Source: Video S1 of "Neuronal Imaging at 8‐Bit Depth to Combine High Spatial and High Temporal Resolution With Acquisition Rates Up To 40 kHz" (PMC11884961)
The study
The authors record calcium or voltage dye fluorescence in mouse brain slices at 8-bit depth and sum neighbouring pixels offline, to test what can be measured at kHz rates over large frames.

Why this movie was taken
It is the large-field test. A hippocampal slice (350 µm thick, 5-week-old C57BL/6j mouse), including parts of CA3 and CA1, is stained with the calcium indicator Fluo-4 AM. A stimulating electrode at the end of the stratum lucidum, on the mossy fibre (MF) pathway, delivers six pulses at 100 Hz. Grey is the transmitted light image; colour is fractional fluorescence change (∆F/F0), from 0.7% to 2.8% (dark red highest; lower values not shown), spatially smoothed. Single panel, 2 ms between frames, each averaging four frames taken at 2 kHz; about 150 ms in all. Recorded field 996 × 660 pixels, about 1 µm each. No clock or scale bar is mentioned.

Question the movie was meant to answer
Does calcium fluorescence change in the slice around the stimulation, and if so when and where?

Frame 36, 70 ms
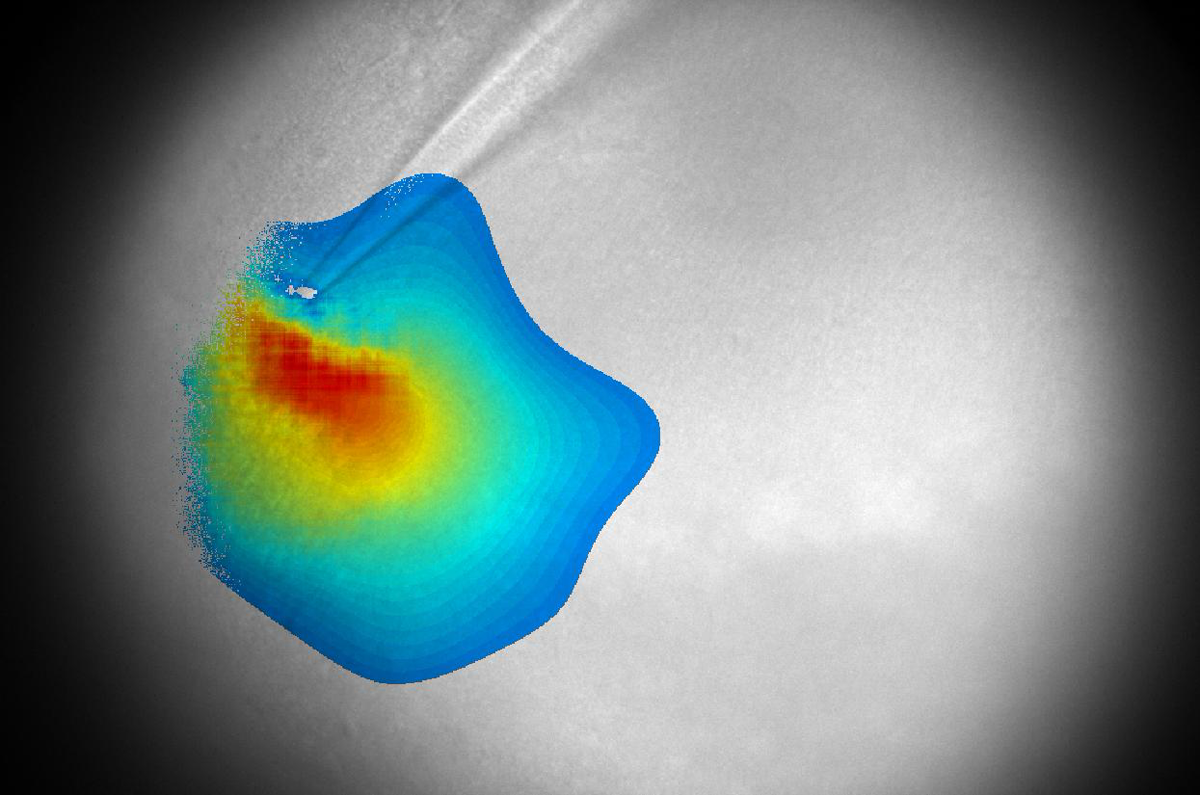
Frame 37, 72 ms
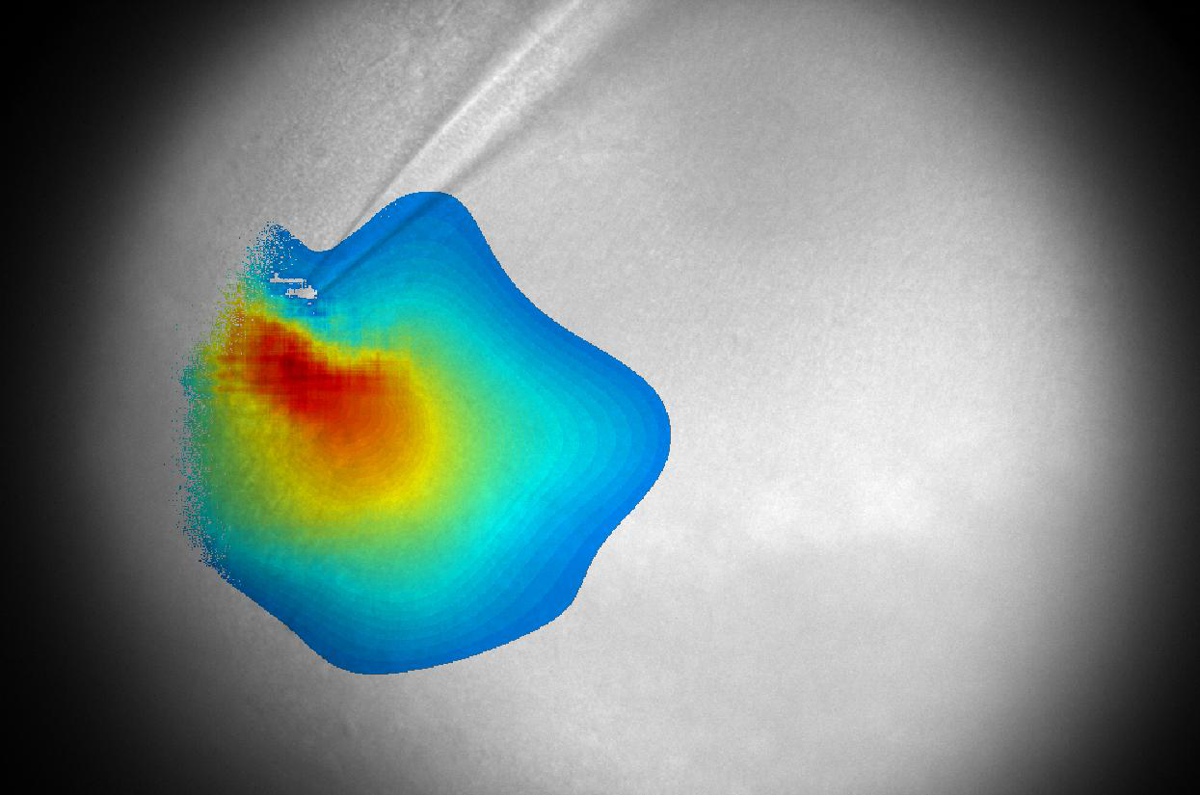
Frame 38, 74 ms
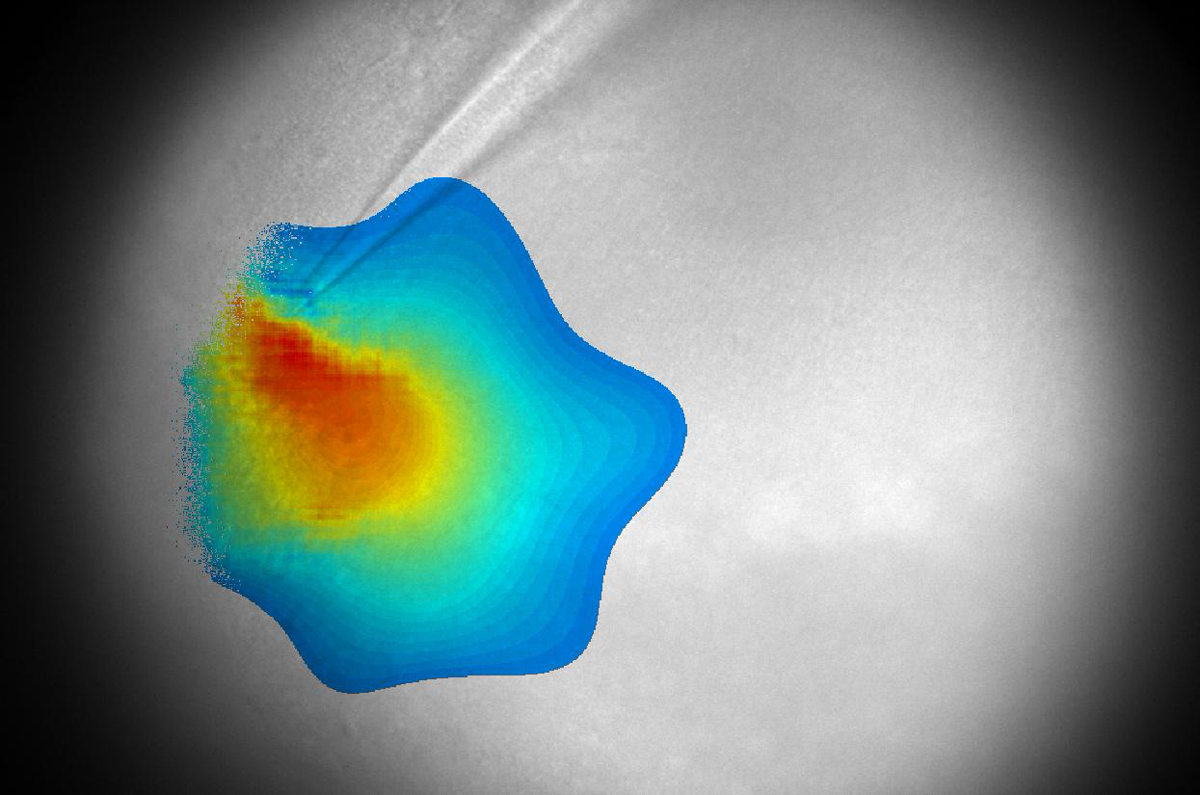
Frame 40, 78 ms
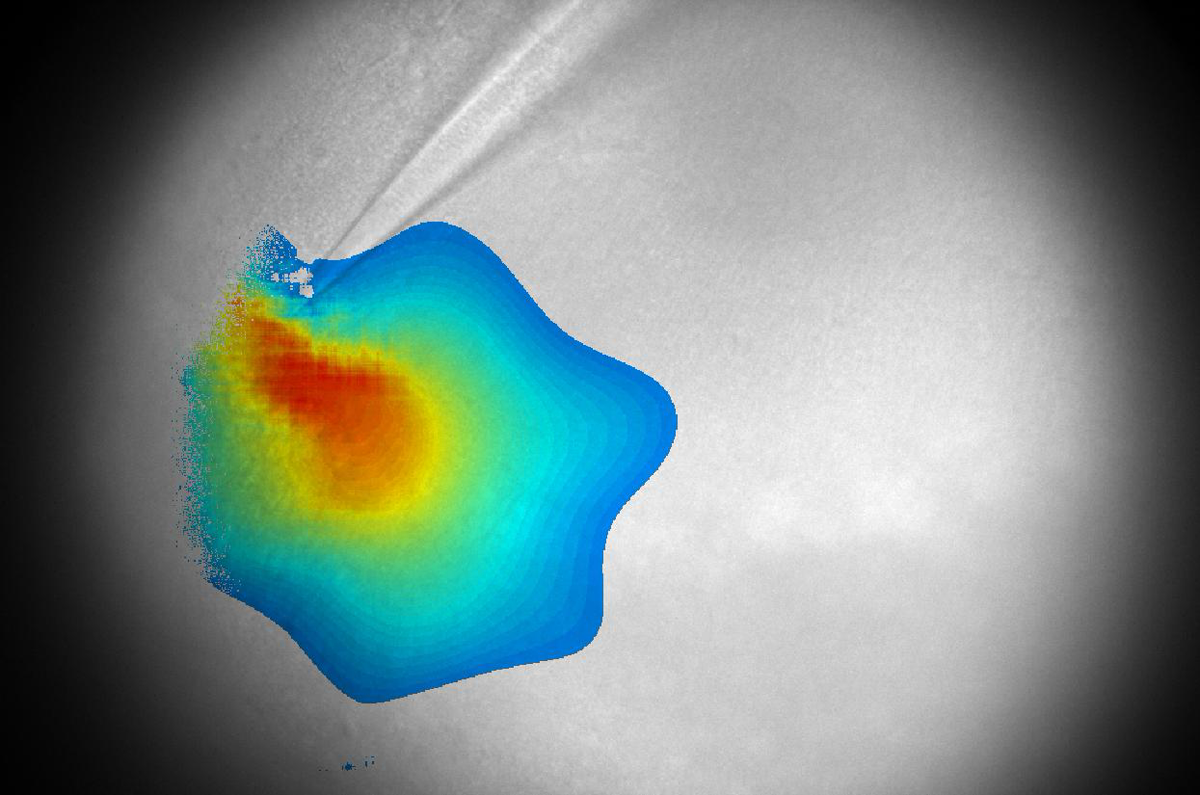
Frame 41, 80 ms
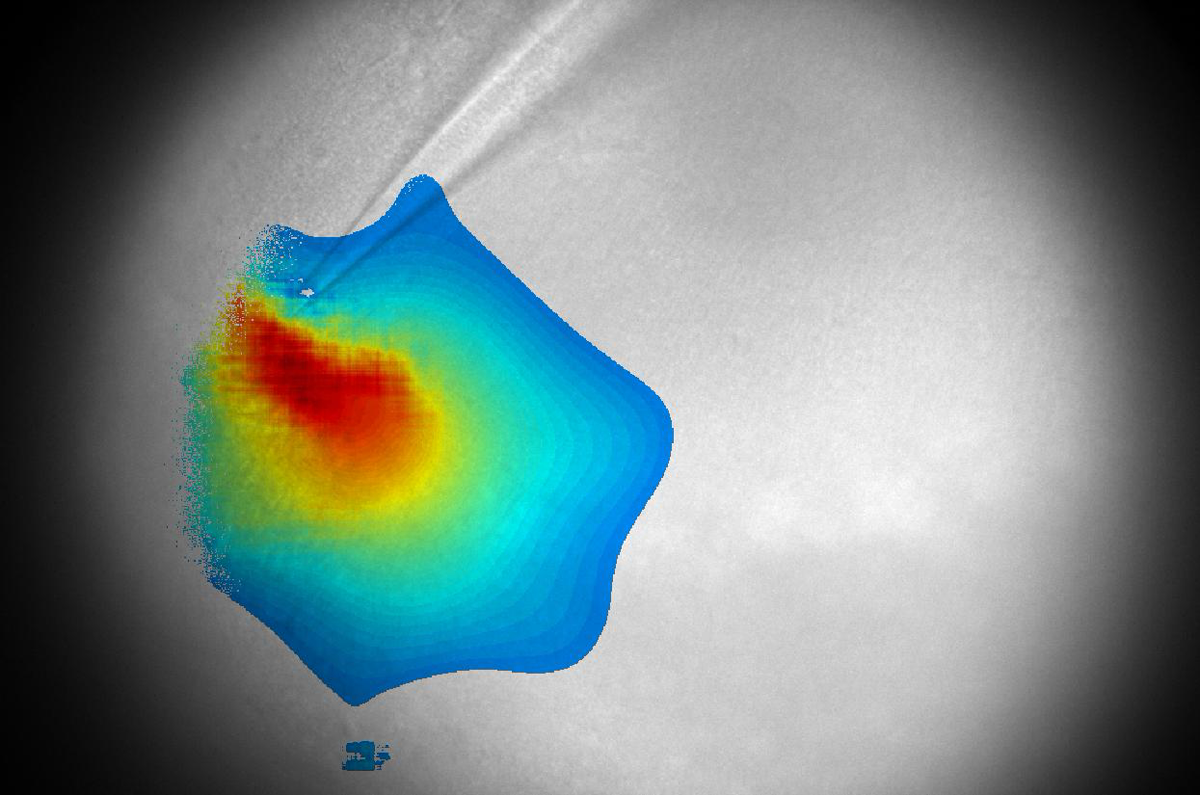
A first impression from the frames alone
Adjoining CA3 tissue steps one frame after the strip at the last two pulses. Seen: at 70 and 80 ms the strip jumps while the adjoining tissue stays nearly flat. That tissue brightens at 72-74 and 82 ms, and at 74 and 84 ms it holds or gains while the strip's core eases. Established: conduction over about 100 µm should take well under 2 ms, and fixed spatial smoothing or scatter adds no delay. Inference: the map may separate a direct fibre component from a synaptically driven CA3 component within one dye signal, without drugs. The limits are a single trial at 2 ms resolution, with similar strip-surround divergences occurring off schedule later.

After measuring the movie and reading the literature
Calcium beside the electrode rises slightly before neighbours
In one mouse hippocampal slice, calcium next to the stimulating electrode rises one to two thousandths of a second ahead of tissue further away, on average over the shocks; whether the neighbours start later or only rise more slowly cannot be told from this movie.

Two tests the interpretation needs could not be run: glutamate block in this slice, and onset fits on raw 0.5 ms frames. The nearest substitute came out undecided: a delayed copy and a slowed copy of the strip's trace fit the neighbouring tissue about equally well in three of three patches. So I can say that the neighbours lag, but not that they start later.

What is seen is this. I turned the colours back into fluorescence values. The strip beside the electrode jumps at 70 and 80 ms while tissue about 115 um away barely moves and then catches up. That much matches the first reader. But the clean one-frame step is present at only two of four pulses, and over all four it does not pass a comparison with random times (P = 0.064). The sturdier result is a graded lag. The distant patch trails the strip in four of four pulses, by 1.6 ms pooled (0.6 to 2.5); the nearer patch trails in four of five, and its pooled interval touches zero, as does that of the patch to the right. Lag grows with distance, from about 0.2 ms to 2 ms, although neighbouring map blocks share one filter. One region, the paper's dark green square, lags in only two of four pulses in the movie. Windows after the train do not produce such a lag.

The source paper's Fig. 3B plots raw-data traces of the same recording at 2 kHz. By eye, the electrode trace leads the purple trace in about five of six pulses, so the map filter did not invent the lead. That filter adapts to each frame, however, and the maps average three trials, so two premises in the finding are wrong. The other slice, in bicuculline, shows no pulse-locked strip and cannot serve as a repeat. All of this is one slice.

The likeliest reason, about 60%, is that tissue at the electrode is excited directly and tissue further away mainly through synapses. This rests on other slices: with the same dye and stimulus, glutamate block leaves about half of the electrode signal and much less at 100 um, and tetrodotoxin removes the rest (7 slices). With another dye, delays grow with distance and shrink under glutamate block. Since half of the electrode signal is itself synaptic, the map is not a clean separation of two components. Slower kinetics remain the main rival.

The lag is real in a softened form, its cause is untested here, and the general finding is known. Only its size pulse by pulse, in one slice, is left.

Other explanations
(a) Slower calcium or dye kinetics in neighbours without a later start: about 25% as the main cause. Fits as well as a delay in 3 of 3 patches; a slow rise alone shifts phase by 1-1.5 ms (synthetic test). For a true delay: the later feet read by eye in Fig. 3B. The kinetics may themselves be synaptic.
(b) Noise or chosen frames: under 5% for the pooled lag, but likely for the exaggerated "flat, then one-frame step" look, present in 2 of 4 pulses. Post-train windows do not imitate the pooled lag.
(c) Display filtering: about 5% as sole cause. An 80-pixel Wiener filter is run three times on each frame after 41 x 41 binning; it is adaptive (established knowledge), so "fixed smoothing" is a wrong premise and the distance gradient in the map may be shaped by it. Against: Fig. 3B traces are from raw data and show the lead.
(d) Slow conduction in thin axons: about 5-10%. Would survive glutamate block; not excluded.

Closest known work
Nearest: PMC11727817 (opened), same laboratory, dye, camera rate, stimulus and display filter. Pulses are distinguishable at the electrode but not 100 um away (representative of 17 slices); glutamate block then TTX separate synaptic from direct signal (7 slices). Differs: no per-pulse lag in the passages I read.
PMC13167447 (opened): Calbryte520 with a voltage dye; calcium peak delay 6.7 ms at the electrode, 8.4 at 200 um, 10.0 at 400 um (12 slices, first pulse), shortened away from the electrode by glutamate block (7 slices). Differs: other dye, paired pulses, longer distances, peak times.
PMC4422028 (opened): review of voltage-dye imaging of hippocampal spread; background.
Left as new: only the pulse-by-pulse size of the lag within about 200 um with Fluo-4, in one slice.

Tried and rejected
Delay against slow-rise fit: does not separate the two. One-frame step at the last two pulses as a distinct event: 2 of 4 pulses and P = 0.064 over all four. My earlier statement that the left patch shows no lag: withdrawn; it is 3 of 4 pulses positive with mixed sizes (1.4, -0.9, 0.8, 0.1 ms), and left-side blocks have median 0.5 ms, 8 of 8 positive. Dark green ROI: lag in only 2 of 4 pulses in the movie. Clipping as cause of the core dip: at most 11% of core pixels. Video S2: not usable. First lock-in runs failed on undefined frames and were redone. Fig. 3B could not be digitised because the file is not in the sandbox; read by eye.

